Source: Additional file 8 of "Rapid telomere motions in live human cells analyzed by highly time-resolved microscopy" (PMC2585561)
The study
The authors film individual telomeres in live human cancer cells at 1-second resolution, track them in 3-D, and test how their motion relates to telomere length, capping and energy supply.

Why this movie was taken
It is one of several ways of displaying telomere motion in unperturbed UMUC3 bladder carcinoma cells. It shows kymographs of the three nuclei in Additional file 3, whose expression levels differ. Telomeres carry a GFP-tagged telomere-binding protein (TRF1 or TRF2; the caption does not say which) and appear as lines. In the source imaging, a stack of 17 planes 0.5 µm apart was taken every second, for 200 s in the standard regime. In the paper's kymographs the vertical axis is time. Movie frames are therefore probably not successive time points but successive slices or views of the kymograph volume; which of these is not stated. The caption's 10 frames/second is probably playback speed. Greyscale; no printed clock, labels or scale bar.

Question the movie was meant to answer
How does the position of each telomere change over time, and how do telomeres in the same nucleus compare?

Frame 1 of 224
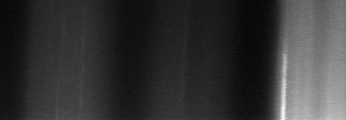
These are nuclei of UMUC3 bladder cancer cells, where telomeres cap the chromosome ends. TRF1 and TRF2 are shelterin proteins that bind double-stranded TTAGGG repeats, so the GFP fusion concentrates on telomeres while unbound protein fills the nucleoplasm. Each telomere is tethered to its chromosome; in HeLa cells most telomeres stay confined when followed for two minutes (PMC9302598). The experiment asks how far each one wanders, and whether neighbours in one nucleus move alike. Time runs upward here, from the start at the bottom through 120 time points, about 120 s at one stack per second, so a still telomere draws a vertical line and a moving one bends.

The nuclei appear as broad bands of free GFP fusion protein, brightest in the one at the right, which probably expresses most; all fade upward as GFP bleaches. At that nucleus's edge, one strongly labelled telomere holds a nearly straight, slightly slanting course, so it moves slowly, perhaps partly with the whole nucleus. Its track ends abruptly a little over halfway through the recording, because the telomere drifts out of this slice rather than losing its protein. The dimmer nuclei show faint, gently wavering, interrupted tracks, suggesting small local movements. A darker stripe in the bright nucleus persists throughout and may be a nucleolus with less of the protein. One slice cannot yet rank telomere mobility.

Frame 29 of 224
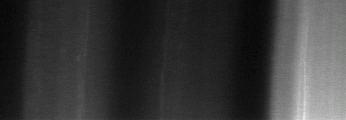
The strongly labelled telomere near the edge of the brightest nucleus keeps its protein and drifts steadily. As the view steps through adjacent spatial slices, its track occupies progressively later parts of the recording and then leaves, because the telomere is being carried across the slices. This supports the earlier reading that the track's end marked an exit from the slice.

Much of that drift is not the telomere's own. Tracks and nuclear borders in all three nuclei lean the same way, but by different amounts: the first nucleus shifts only about two thirds as far as the bright one. Cells farther away in the source images hardly move, so the nuclei themselves are moving, probably as their cells shift or contract, rather than the stage. Motion within the nucleus is what remains after subtracting each nucleus's own slant. A hook in the first nucleus is probably not one telomere's excursion: a second spot lies beside the slanting track at the same moment, so two close telomeres share this slice.

A thinner, fainter telomere has come into view deeper in the bright nucleus. It holds a nearly straight course, so it too shows little motion of its own. Its weaker signal could mean fewer repeats or poorer focus.

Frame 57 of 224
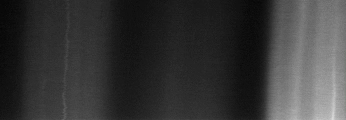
Individual telomeres in the first nucleus now show their own motion clearly. One holds a continuous track through the whole recording, with small, rapid sideways steps on a slow drift and its most marked zigzags near the start. Its jitter is greater than its faint signal alone would produce, so much of it is real. It never strays far, as expected of a chromosome end jostled by thermal and perhaps energy-dependent forces but tethered by its chromatin.

A few slices earlier, two other telomeres in this nucleus differed: one slanted while the other, near the nuclear edge, stayed more upright with its own wavers. The nucleus's shared movement therefore does not explain every track. The jog in the slanting track is better read as two close telomeres whose images overlap and later separate than as one telomere's brief excursion.

In the bright nucleus, the strong telomere has left these slices and another appears deeper in, mainly in the first half of the recording, on a smoother course. It may be less mobile, but high free-protein background could hide fine jitter. The middle nucleus shows no clear telomere here.

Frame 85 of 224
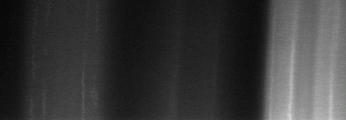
Several telomeres in the first nucleus now reveal that they share a slow drift but jitter individually. Two near its outer side and others near its inner side enter the view one after another. Their tracks tend to appear early in the recording and extend later as the slices advance, as the deep telomere's did in the bright nucleus. In the bright nucleus this follows from the whole nucleus moving across the slicing direction by about three slices. The first nucleus moves only about one slice that way, so its shift explains the effect only partly and its telomeres' own movements probably add to it. Either way, a track's length here does not measure how long a telomere stays put. The short gaps and fine zigzags are more informative: these telomeres probably hop in and out of the thin slice around tethered positions.

In the bright nucleus, an interior telomere comes sharply into view, its smooth course nearly parallel to the nuclear border. Most of its displacement is therefore probably shared, with little visible motion of its own. The middle nucleus shows only faint, diffuse bands, which could be weakly labelled telomeres or uneven free protein.

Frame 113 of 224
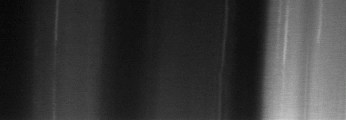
A clear telomere now appears near the middle nucleus's border facing the bright cell. It is sharper than the hazy band behind it, and in the source images it sits where a larger, very weakly labelled nucleus overlaps or adjoins that band; it probably belongs there, since its total displacement matches that nucleus. Even a very dim cell thus carries enough tagged protein to mark a chromosome end. This telomere stays nearly still at first, then bends and leans from about 50 s. The bend is not its own: other telomeres of the weakly labelled nucleus shift equally at that moment, and a neighbouring weakly labelled nucleus shifts too. The bright nucleus drifts on without a distinct step and distant cells stay still, so these nuclei probably moved with their cells, for example in a brief contraction.

In the first nucleus, an interior telomere follows a much smoother course than the zigzagging one seen earlier, also in the interior. It is more strongly labelled, but its jitter stays about half as large after allowing for that, so telomeres in one nucleus do differ in mobility, perhaps through length, attachment or local chromatin.

In the bright nucleus, two closely spaced telomeres enter together near the border and run almost parallel, keeping their spacing. Shared nuclear movement explains this without any physical link. Their tracks, and a third deeper one, again reach later times as the slices advance.

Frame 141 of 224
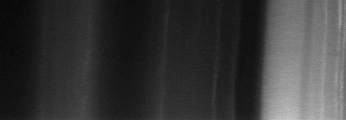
A very strongly labelled telomere and a fainter close neighbour come into view in the far part of the bright nucleus and run almost in parallel. They share one pool of free protein, so expression cannot explain the difference. More bound repeats, overlapping telomeres or better focus could.

The strong telomere's track is nearly continuous in the middle slices, then breaks into segments as the view moves on. At the edge of its range, it probably enters the slice only during small excursions, as expected of tethered jiggling on top of nuclear drift. A fainter telomere beside the putative nucleolus keeps a smoother course.

In the middle nucleus, the telomere that bent leaves the view. One telomere near the opposite border and two on the side facing the bright cell replace it. All stay nearly upright early in the recording and lean more later, with slight wavers. That again points to movement of the nucleus rather than to a change at one chromosome end. In the first nucleus, the smooth interior telomere leaves, another faint interior one passes through, and a faint, short oblique track appears near its inner border, too weak to judge.

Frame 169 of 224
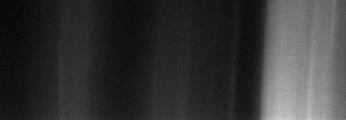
The slices now approach the edge of the first nucleus, whose band of free protein narrows, which supports reading the movie as spatial slices. A faint telomere appears at its outer border, mainly in the first half of the recording, nearly upright with a tiny kink; this partial track is too short to show whether it is confined.

In the bright nucleus, the strong telomere and its neighbour leave. Another then enters early in the recording, briefly spans it and remains only near the end. Its path is steadier in the first half and leans more in the second; its overall displacement resembles the border's, so the nucleus's own movement probably explains most of it. A further telomere emerges beside the putative nucleolus as that dark stripe fades. It may lie at the nucleolar surface, but this projection cannot show contact.

In the middle nucleus, the track near the bright cell strengthens and looks doubled, suggesting two unresolved neighbours, then fades to a short, slightly wavering segment while the others disappear. None makes a large excursion here.

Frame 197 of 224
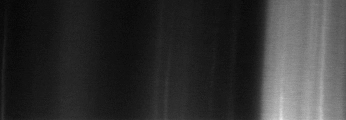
A telomere in the dim region between the middle nucleus's haze and the bright cell now gives one of the clearest tracks there. Its contrast comes from how little free protein surrounds it, and in the source images it lies at the edge of the very weakly labelled nucleus. It spans the recording before fading to fragments. Its total displacement slightly exceeds that of the bright nucleus's border but is what the weakly labelled nucleus's own shift predicts. Nuclear movement therefore accounts for most of its path, leaving small kinks early in the recording as probable tethered jiggling. Two fainter telomeres then appear toward the opposite side.

In the bright nucleus, two far-side neighbours run nearly parallel while a border telomere passes through and another enters early in the recording, again favouring movement with the nucleus over independent travel.

The first nucleus fades as the slices leave it. Its outer telomere, seen upright earlier, leaned in the later part of the recording before vanishing. A separate telomere at the field's edge belongs to another, partly cropped nucleus, also very weakly labelled.

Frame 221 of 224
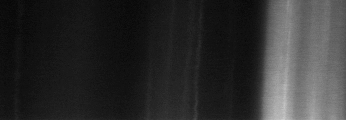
Two telomeres on the side of the middle nucleus facing the weakly labelled one give a close comparison. The first enters early in the recording, spans it along a smooth, leaning course, then fades from its early part onward. A second, toward the bright cell, replaces it the same way but with rapid side-to-side wavers. The fine jitter alone does not set them apart: the second is dimmer for much of the recording, and once that is allowed for, their rapid sideways steps are about equal. Their slower motion does differ. The first travels as far as the weakly labelled nucleus carries it, whereas the second lags early and ends about a quarter short of that, so it probably shifts within its chromatin, unless it belongs to the overlapping hazy nucleus, which moves less. Free protein around the second is somewhat lower, so background does not hide the difference. The movie gives no telomere lengths to explain it.

In the bright nucleus, the border telomere's track shifts to later times and leaves, and a fainter one follows at nearly the same lateral position. This is probably a neighbour deeper along the slicing direction, though re-entry of the same telomere cannot be excluded. The far-side pair fades.

The first nucleus shows no clear telomere. A new, broken, wavering track appears near the field's edge and probably belongs to the partly cropped neighbouring nucleus.

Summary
Telomeres in these UMUC3 nuclei are marked by a GFP fusion to TRF1 or TRF2, with unbound protein filling the nucleoplasm. Each telomere is tethered by its chromosome, so it should jiggle locally while being carried along by any movement of the nucleus. The tracks fit that picture. The movie steps through adjacent spatial slices of the three-nucleus recording, and time runs upward through 120 time points, about 120 s at one stack per second, so frame numbers are not times.

A zigzagging telomere in the first nucleus spans the recording (frame 57), whereas a smoother one appears at frame 113. Beside the middle nucleus, a telomere bends partway through (frame 113), as do other telomeres of the same weakly labelled nucleus, so the bend is nuclear movement. Telomeres in the bright nucleus mostly follow smooth courses parallel to its border. Nuclear movement therefore explains most of the displacement. No clear track here makes a large independent excursion, although a telomere that leaves the thin slice is lost from view. In the source recording, at least one telomere outside these slices shifts abruptly on its own.

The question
The movie answers partly. Most telomeres are carried slowly with their nucleus and add small sideways wavers (frames 57, 113, 221). In the source recording, once each nucleus's shift and slight turn are removed, the net displacement of a typical telomere that can be followed is about a tenth to a third of the nucleus's own. Telomeres in one nucleus do not all behave alike: in the first nucleus the zigzagging one (frame 57) jitters about twice as much as the smooth one (frame 113), even after allowing for its weaker signal. Near the middle nucleus, one late telomere follows the weakly labelled nucleus and its neighbour lags behind it (frame 221), though overlapping nuclei make that comparison less secure.

The movie cannot give absolute mobility values or a full ranking of telomeres. It has no scale bar, each slice shows only one sideways direction, nuclear movement carries telomeres through the slices, and free protein in the bright nucleus may hide jitter. It also says nothing about telomere length.

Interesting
First, the nuclei do not move together. Distant cells in the source recording stay nearly still, the weakly labelled nucleus shifts about one and a half times as far as the bright one, and it moves in a step at about 50 s that a neighbouring weakly labelled nucleus shares (the bend at frame 113). Stage drift cannot explain this. I am fairly sure the cells or nuclei moved, but contraction is a guess. Labelling actin and the nuclear envelope, and blocking myosin, would test it. Drift must be corrected nucleus by nucleus before telomere mobility is compared.

Second, neighbouring telomeres in the bright nucleus keep their spacing (frame 113, and again around 141). Shared nuclear movement is the likeliest reason; shared chromatin constraint is a guess. Correlating pairwise motion with separation, after subtracting 3-D nuclear shift and rotation, would test this.

Third, some telomeres in the high-expressing nucleus carry much more signal than any in the dimmer nuclei (frames 1 and 113). Binding sites in dim cells may be incompletely occupied by the fusion, perhaps because native protein competes. My confidence is low, because telomere length and focus also matter. Quantifying GFP against telomere FISH in the same cells, across expression levels, would separate these explanations.

